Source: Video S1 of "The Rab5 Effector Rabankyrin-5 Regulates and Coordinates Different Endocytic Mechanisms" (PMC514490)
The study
The authors study Rabankyrin-5, a protein with a BTB/POZ domain, ankyrin repeats and a FYVE-finger, in relation to the small GTPase Rab5 and to the ways mammalian cells take up material from outside.

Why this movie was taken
To follow the protein and actin together in living cells. NIH3T3 mouse fibroblasts were transiently transfected with YFP-Rabankyrin-5 and CFP-beta-actin. The two channels are merged in one panel; green is most likely Rabankyrin-5 and red actin, with yellow/orange where both signals overlap, but the paper does not state the colour assignment. Widefield epifluorescence, 100x oil objective, 37 °C. One image every 3 s for 15 min (300 frames), played at 15 frames per second. No clock or scale bar is visible in the frames supplied; the camera is listed as 0.134 µm per pixel with 2 x 2 binning, but whether this applies to the exported movie is unsure.

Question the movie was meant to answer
Where are the Rabankyrin-5 and actin signals in the living cell, and how, if at all, do they change relative to each other over time?

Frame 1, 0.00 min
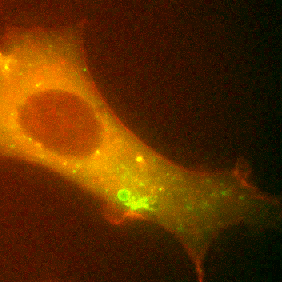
This fibroblast takes up fluid and membrane at its surface, and the movie asks how Rabankyrin-5 and actin share that work. From other work, actin polymerises under the plasma membrane to raise ruffles, some of which fold back and close into large, fluid-filled macropinosomes. These usually shed actin and acquire active Rab5 and the lipid PI3P, the kind of membrane a FYVE-finger protein can bind. Following both labels should show whether Rabankyrin-5 joins while actin is still present or only afterwards.

The cell already has active-looking surface and endosomal compartments. Assuming the likely channel assignment, actin is enriched along the cell margin, in the thin processes and in a ruffle-like protrusion on one flank. Just inside that ruffle, Rabankyrin-5 outlines a round vacuole about one-sixth the length of the nucleus, large enough to be a macropinosome, with no distinct actin coat. Beside it lies a dense Rabankyrin-5 cluster, probably crowded or irregular endosomes, and smaller puncta are scattered through the cytoplasm. Both proteins also have a diffuse pool, with Rabankyrin-5 weaker over the nucleus.

The ruffle's nearness suggests this is a site of uptake, but one frame cannot show that the vacuole formed there; endosome fusion, or enlargement caused by overexpression, could also explain it.

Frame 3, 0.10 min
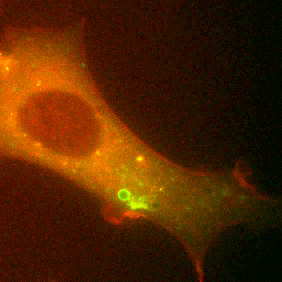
The fibroblast keeps actin and Rabankyrin-5 in neighbouring but separate zones over these six seconds. Actin stays concentrated in the ruffle at the cell edge, whose rounded lobe pushes out slightly. Ruffles are remodelled within seconds by new branched filaments in other cells, so this small advance probably reflects local polymerisation, though it is near the limit of what two short steps can show.

The vacuole hardly moves or changes size, and Rabankyrin-5 stays all around its membrane, with still no distinct actin coat. Its rim now stands out more clearly from its lumen, which fits a membrane-bound protein. This is not new recruitment: after the first image the Rabankyrin-5 signal drops by about a fifth in cytoplasm, nucleus and empty background alike and then holds steady, so a brighter first exposure explains the change. The adjoining cluster looks more compact for the same reason, and shows no clear fusion with the vacuole. Rabankyrin-5 therefore remains stably on this compartment while actin remodels at the surface nearby.

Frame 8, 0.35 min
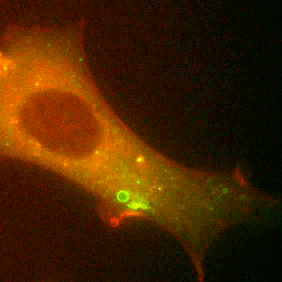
The ruffle gathers its actin into a small, ring-like structure at its outer tip, about two-thirds as wide as the Rabankyrin-5 vacuole. The tip is only an irregular actin patch at first; it rounds up over the last six to nine seconds and shows a slightly dimmer centre, still joined to the actin band along the cell edge. This is probably membrane curling into a cup, the step that precedes macropinosome closure in other cells, but a ruffle fold seen end-on would look similar, and nothing here shows that it has sealed.

The new ring carries no detectable Rabankyrin-5. The existing vacuole keeps its full Rabankyrin-5 rim and its size, shifting only slightly, while the adjoining cluster flattens beside it. Actin and Rabankyrin-5 thus mark two different structures here, which would fit an actin-first sequence if the ring becomes a vesicle and later gains Rabankyrin-5. On the opposite flank, a looped actin ruffle collapses into a compact fold without acquiring visible Rabankyrin-5.

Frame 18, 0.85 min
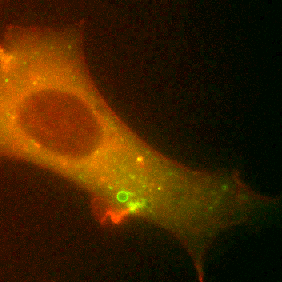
The ruffle keeps building actin instead of visibly releasing a vesicle. The ring at its tip persists for about another 15 seconds, then loses its clear centre from about 0.60 min as actin fills in around it and a second actin arm grows beside it; by now the two form a thick, zigzag fold, while the thin actin-containing veil next to it spreads outward. This probably reflects continued branched polymerisation that pleats the membrane. The ring may have been a transient cup or a fold seen end-on, and a small cup that closed and is now hidden inside the dense actin cannot be excluded.

Rabankyrin-5 does not visibly join the new folds. Its cluster draws together at the inner end of the actin band, where the signals touch, but widefield overlap cannot establish shared membrane. The vacuole keeps its size and complete Rabankyrin-5 rim, and gains a short side projection, either a tubule or a small endosome docked against it. The opposite ruffle thins, so actin growth is local to this flank.

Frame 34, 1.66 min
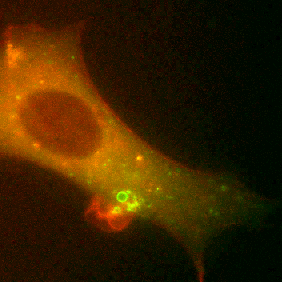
The fibroblast has now probably internalised a small macropinosome from this ruffle, and Rabankyrin-5 joins it while actin is still dense. At 1.00 min the fold is a compact actin mass; a faint Rabankyrin-5 ring about half the vacuole's width is there at 1.05 min, close to where the earlier actin ring condensed, and its signal roughly doubles in about 15 seconds with strong actin overlap. A rise in place fits recruitment better than an existing endosome travelling in, though an endosome coming into focus is possible. From about 1.20 min the ring moves steadily inward, and the actin around it loosens but does not vanish, while Rabankyrin-5 stays. This fits closure, Rab5/PI3P acquisition and then actin shedding, although neither sealing nor those signals is visible, and widefield cannot separate an actin coat from overlying ruffle. In other cells, too, Rabankyrin-5 arrives on new macropinosomes just after a first step that coincides with removal of their actin (PMC8590015).

So the 0.85 min fold was probably a site of vesicle formation rather than pleating alone, though its link to the earlier ring is unproven.

Actin meanwhile spreads outward into a new curved lobe beyond the vesicle, without a Rabankyrin-5 rim. The old vacuole stays unchanged while its neighbouring cluster resolves into small endosome-like puncta.

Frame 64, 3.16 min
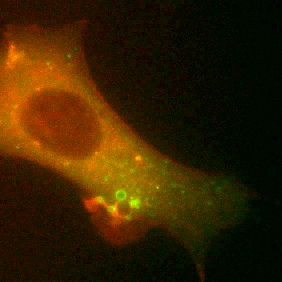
The ruffle now appears to form a second, larger uptake compartment, with actin again ahead of Rabankyrin-5. The curved lobe folds into bright actin arms by 1.91 min. As these thicken and merge over the next half minute, a dim, round lumen emerges beside the old vacuole, clear from about 2.66 min and slightly wider than that vacuole. The lumen probably excludes both cytosolic pools because it holds fluid, either in a sealed macropinosome or in a deep cup still open to the medium. Actin is densest along its side and base, while the outer veil spreads and dims.

Rabankyrin-5 has not formed a complete rim here, but small ring-like endosomes and a patch gather at the compartment's edge from 2.91 min, perhaps docking or marking the start of recruitment. The small vesicle seen at 1.66 min fades to a single punctum by about 2.1 min, through loss of Rabankyrin-5 or a move out of focus. A different Rabankyrin-5 ring appears at the base of the neighbouring fold from about 1.76 min, while that vesicle is still visible, so this flank carries at least two small Rabankyrin-5 compartments close to actin folds. The old vacuole persists, slightly smaller and dimmer, though focus could contribute.

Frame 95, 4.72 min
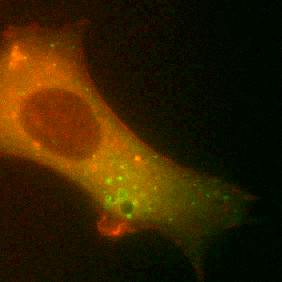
The larger compartment passes from actin to Rabankyrin-5, then loses most of that too. At 3.41 min an actin crescent still lines its fold-facing side, with Rabankyrin-5 appearing on the rim; within about 15 seconds Rabankyrin-5 closes into a bright, complete ring. Actin does not leave at once: the crescent shares the rim at 3.66 min at roughly three-quarters of its earlier strength and fades to background only around 4.1 to 4.2 min. The two coats therefore overlap for about 40 seconds, which fits a newly formed macropinosome, probably sealed by then, acquiring Rab5 or PI3P while its actin disassembles. It strengthens the actin-first sequence. Fusion with the endosomes clustered around it may also deliver Rabankyrin-5.

The Rabankyrin-5 rim stays above half its peak for only about 55 seconds, until roughly 4.3 min, and about a quarter remains at 4.72 min, with one bright Rabankyrin-5 endosome beside the lumen. The vacuole therefore outlasts most of its coat, perhaps because it is maturing and losing Rab5 or PI3P. Small endosomes remain bright, so bleaching alone is unlikely, though focus may contribute to this loss and to the older vacuole's dimming.

Outside, the actin veil begins to fold from about 4.0 min, retracts, and becomes a dense, cup-like ruffle without visible Rabankyrin-5, possibly another uptake attempt.

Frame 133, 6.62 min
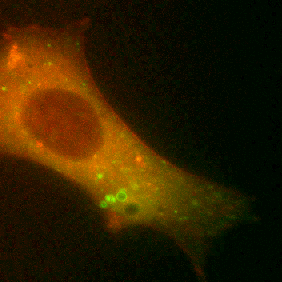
The surface cup probably aborts instead of yielding a macropinosome. Its actin ring narrows and draws back toward the cell from about 5.0 to 6.3 min, then disperses into a faint patch by 6.62 min. No Rabankyrin-5 rim forms on it and no new lumen appears inside, so a ring of actin alone does not commit the membrane to uptake here; closure out of focus remains possible.

The larger vacuole keeps its fluid lumen while the last trace of its Rabankyrin-5 rim disappears by about 5.8 min, even as nearby rims sharpen. That favours real coat loss, although its own blurred, flattened outline suggests it lies at another depth. The bright endosome beside it moves around its edge from about 5.0 min and joins the neighbouring cluster by 5.97 min, without visibly fusing with the vacuole.

The older vacuole regains a complete rim, but only to a little over half its starting contrast, so part of its earlier dimming was reversible and part may be lasting. Refocusing or renewed recruitment could explain the recovery. Small Rabankyrin-5 endosomes now line up beside it, probably tethered, with no clear fusion.

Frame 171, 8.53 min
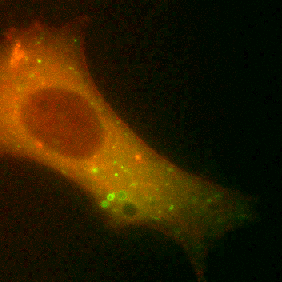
The fibroblast stops ruffling at this flank while its endosomes keep exchanging position and probably membrane. The last actin of the aborted cup disperses by about 7.6 min, leaving a low, smooth edge and no new lumen, so uptake here pauses.

The larger vacuole becomes rounder and clearer but gains neither a Rabankyrin-5 nor an actin rim. Its better definition makes defocus a weaker explanation and strengthens the case for real coat loss, probably from falling Rab5 or PI3P.

The older vacuole's rim dims from about 6.8 min to less than half by 7.4 min and recovers only slightly around 8.1 min, while the endosomes beside it stay bright. This could be slower Rabankyrin-5 loss, but its rim recovered once before, so a depth change is still possible. A small Rabankyrin-5 body on its inner side brightens, then lies apart by 8.23 min and moves toward the nucleus, either a bud that pinched off or a docked endosome leaving.

The adjoining puncta rearrange into one bright ring with a small attachment, which suggests homotypic fusion, though they may only be overlapping or turning.

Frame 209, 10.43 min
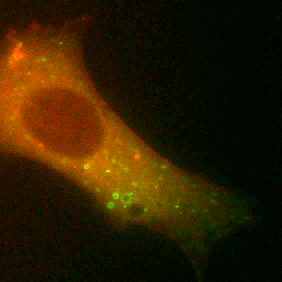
The Rabankyrin-5 endosomes dock and undock without fusing, while the larger vacuole beside them stays bare, so membranes only micrometres apart keep different identities. The bright ring presses against the older vacuole from about 8.7 to 9.9 min, rim to rim, then stands clearly apart by 10.43 min with both outlines intact. Such reversible contact suggests tethering that does not always proceed to fusion, although a ring sliding past at another depth would look similar. The bright ring also loses its side attachment and becomes a simple round ring, either by absorbing a docked endosome or releasing it.

The older vacuole's rim stays faint until about 9.8 min, then returns as a clearer ring by 10.43 min, with small endosomes beside it. A second recovery points to depth changes or renewed recruitment, but it is weaker than the one before, so a slow net loss of Rabankyrin-5 may run underneath.

The larger vacuole keeps its lumen but gains no rim, even when bright Rabankyrin-5 endosomes come to its edge from about 9.5 min. They may be touching or tethering to it, but contact alone does not restore its coat. The whole group shifts slightly away from the nucleus with the bare vacuole, probably carried by the cytoplasm as the flank edge draws in. No new actin ruffle or coat forms here, so uptake remains paused.

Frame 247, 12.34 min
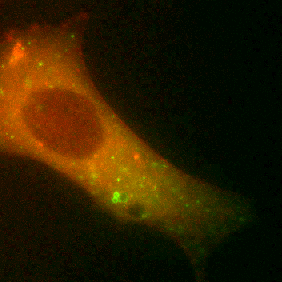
The fibroblast gathers its Rabankyrin-5 compartments into a tight cluster, probably by tethering them before fusion. The bright ring returns to the older vacuole and touches it again by about 11.4 to 11.7 min; the outer ring then moves in quickly, so all three are in contact by 12.04 min. They still show separate outlines at 12.34 min, so docking fits better than completed fusion, though widefield could make compartments at different depths seem to touch. In other cells, active Rab5 recruits tethers that hold early endosomes together before SNAREs fuse them.

The two small rings stay much brighter than the older vacuole, whose rim contrast falls by about half from 12.0 min, once all three are in contact. Free mixing of their membranes would tend to even out this difference, another hint that they remain separate. The bare vacuole stays outside the cluster without a rim, although a Rabankyrin-5 endosome remains at its outer edge and blurs into a patch by 12.34 min. The nearby cell edge forms no new actin ruffle, and no actin coat is visible on the cluster.

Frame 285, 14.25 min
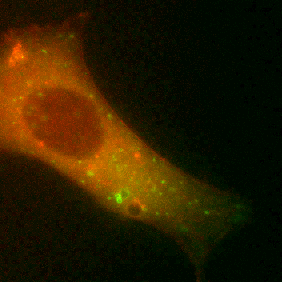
The bare vacuole regains actin without regaining Rabankyrin-5, so losing its first actin coat did not end its contact with actin. Patches brighten at its edge from about 13.3 min and build on its inner side by 13.95 min; by 14.25 min a thin, uneven actin-rich rim surrounds a rounder, sharper lumen. This is probably new polymerisation on or beside the vacuole. In other cells, such actin can move endosomes, shape or sort their membrane, or surround vacuoles that have fused with the surface, but none of these outcomes is visible here. A small ruffle above it, or better focus on nearby cortical actin, could also explain the rim.

The two small Rabankyrin-5 rings turn together against the older vacuole and keep separate outlines after about two minutes of contact, which supports stable tethering over rapid fusion. In other cells, very young macropinosomes also fail to fuse despite extensive contact, and do so only later in maturation (PMC8590015). The older vacuole's own rim almost disappears from about 12.7 to 13.9 min and is faintly back by 14.25 min, while the rings beside it stay bright, so it either moves in depth or carries little Rabankyrin-5 by now. A small Rabankyrin-5 endosome now lies beside the pair, without clear fusion.

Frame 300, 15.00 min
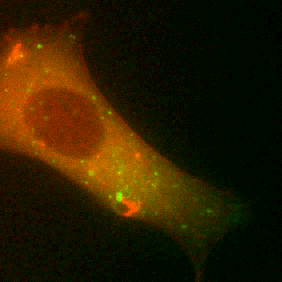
The bare vacuole is now driven sideways by a rapid, one-sided burst of actin polymerisation, or so its movement suggests. From 14.35 min its thin rim thickens on the side away from the nucleus, and by 15.00 min a dense, branching crescent, about nine times the bright actin area of 45 seconds earlier, fills much of the vacuole's earlier position. The lumen shifts along the cell edge toward the nucleus by roughly three-quarters of its own width and narrows by about a third, and the thin actin rim on its leading side advances with it. That joint movement fits a vacuole being pushed or squeezed, much as asymmetric actin propels endosomes in other cells, better than a ruffle merely spreading over it. The zigzag arms still resemble the earlier surface folds, so a ruffle that indents or partly covers the vacuole cannot be excluded. Such strong local growth makes refocusing on existing cortex unlikely, and shows that the pause in actin activity here has ended.

Rabankyrin-5 forms no clear rim on this actin or on the vacuole. Its two small rings merge into one blob near 14.5 min but show two outlines again seconds later, so they overlapped rather than fused. The older vacuole's rim brightens briefly, then dims. The recording thus ends with the two proteins on adjacent structures; the one clear handover, beginning near 3.4 min, ran from actin to Rabankyrin-5.

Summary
This fibroblast takes up fluid by raising actin ruffles that can close into macropinosomes, which then appear to exchange actin for Rabankyrin-5. At 0.00 min, actin fills a ruffle on one flank, while Rabankyrin-5 already rims a vacuole and a dense endosome cluster just inside it. The ruffle thickens and folds by 0.85 min. A small Rabankyrin-5 ring appears within the actin from 1.05 min, brightens over about 15 seconds and moves inward. A larger lumen emerges by 2.66 min; its actin-lined rim gains Rabankyrin-5 at 3.41 min and carries a complete Rabankyrin-5 ring by 3.66 min, with the actin fading more slowly, to about 4.2 min. The Rabankyrin-5 rim is down to about a quarter by 4.72 min, although the lumen persists, probably because the membrane matures and loses Rab5 or PI3P. A later actin cup collapses by 6.62 min without a visible vesicle, and ruffling pauses. Rabankyrin-5 endosomes touch, separate and cluster again by 12.04 min without evident fusion. From 13.3 min actin returns beside the bare vacuole, forming a dense crescent by 15.00 min as the vacuole shifts away from it.

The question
The movie answers this partly. Actin concentrates in surface ruffles, folds and cups, whereas Rabankyrin-5 marks vacuole rims and smaller endosomes inside the cell (0.00, 0.85, 10.43 min). The two are mostly on neighbouring structures. In the clearest sequence, actin comes first, both share the rim for about 40 seconds (3.4 to 4.1 min), and Rabankyrin-5 then remains alone before most of it is lost by 4.72 min. The smaller ring from 1.05 to 1.66 min supports the same order. Work in other cells also places Rabankyrin-5 just after the step at which new macropinosomes shed actin (PMC8590015). The late actin beside the bare vacuole brings no Rabankyrin-5 back. One clear handover in one overexpressing cell, seen in widefield and with assumed channel assignment, cannot establish sealing, shared membrane, or whether Rabankyrin-5 is needed for uptake.

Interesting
1. The larger vacuole holds its Rabankyrin-5 rim above half strength for only about 55 seconds, while the older vacuole shows a rim, with dips and ever weaker recoveries, for the whole 15 minutes. Neighbouring macropinosomes may differ in Rab5 or PI3P lifetime. I am fairly sure of the difference, less of its cause, because focus varies. Confocal stacks with Rab5, PI3P and Rab7 reporters would test it.

2. Actin returns beside the bare vacuole from 13.3 min and grows on one side as the lumen and its leading rim shift together. Pushing or squeezing fits this best, but a ruffle indenting or covering the vacuole remains possible. Confidence is modest. Three-dimensional imaging with a fluid tracer, plus acute Arp2/3 inhibition, would distinguish these.

3. Rabankyrin-5 compartments can touch and part again (8.7 to 10.4 min), and two small ones stay paired for about three minutes with separate outlines, which suggests that tethering outlasts or stalls before fusion. Confidence is moderate, since depth can mimic contact. Content-mixing dyes or photobleaching one rim would test fusion, and endogenous tagging would test whether overexpression causes the clustering.

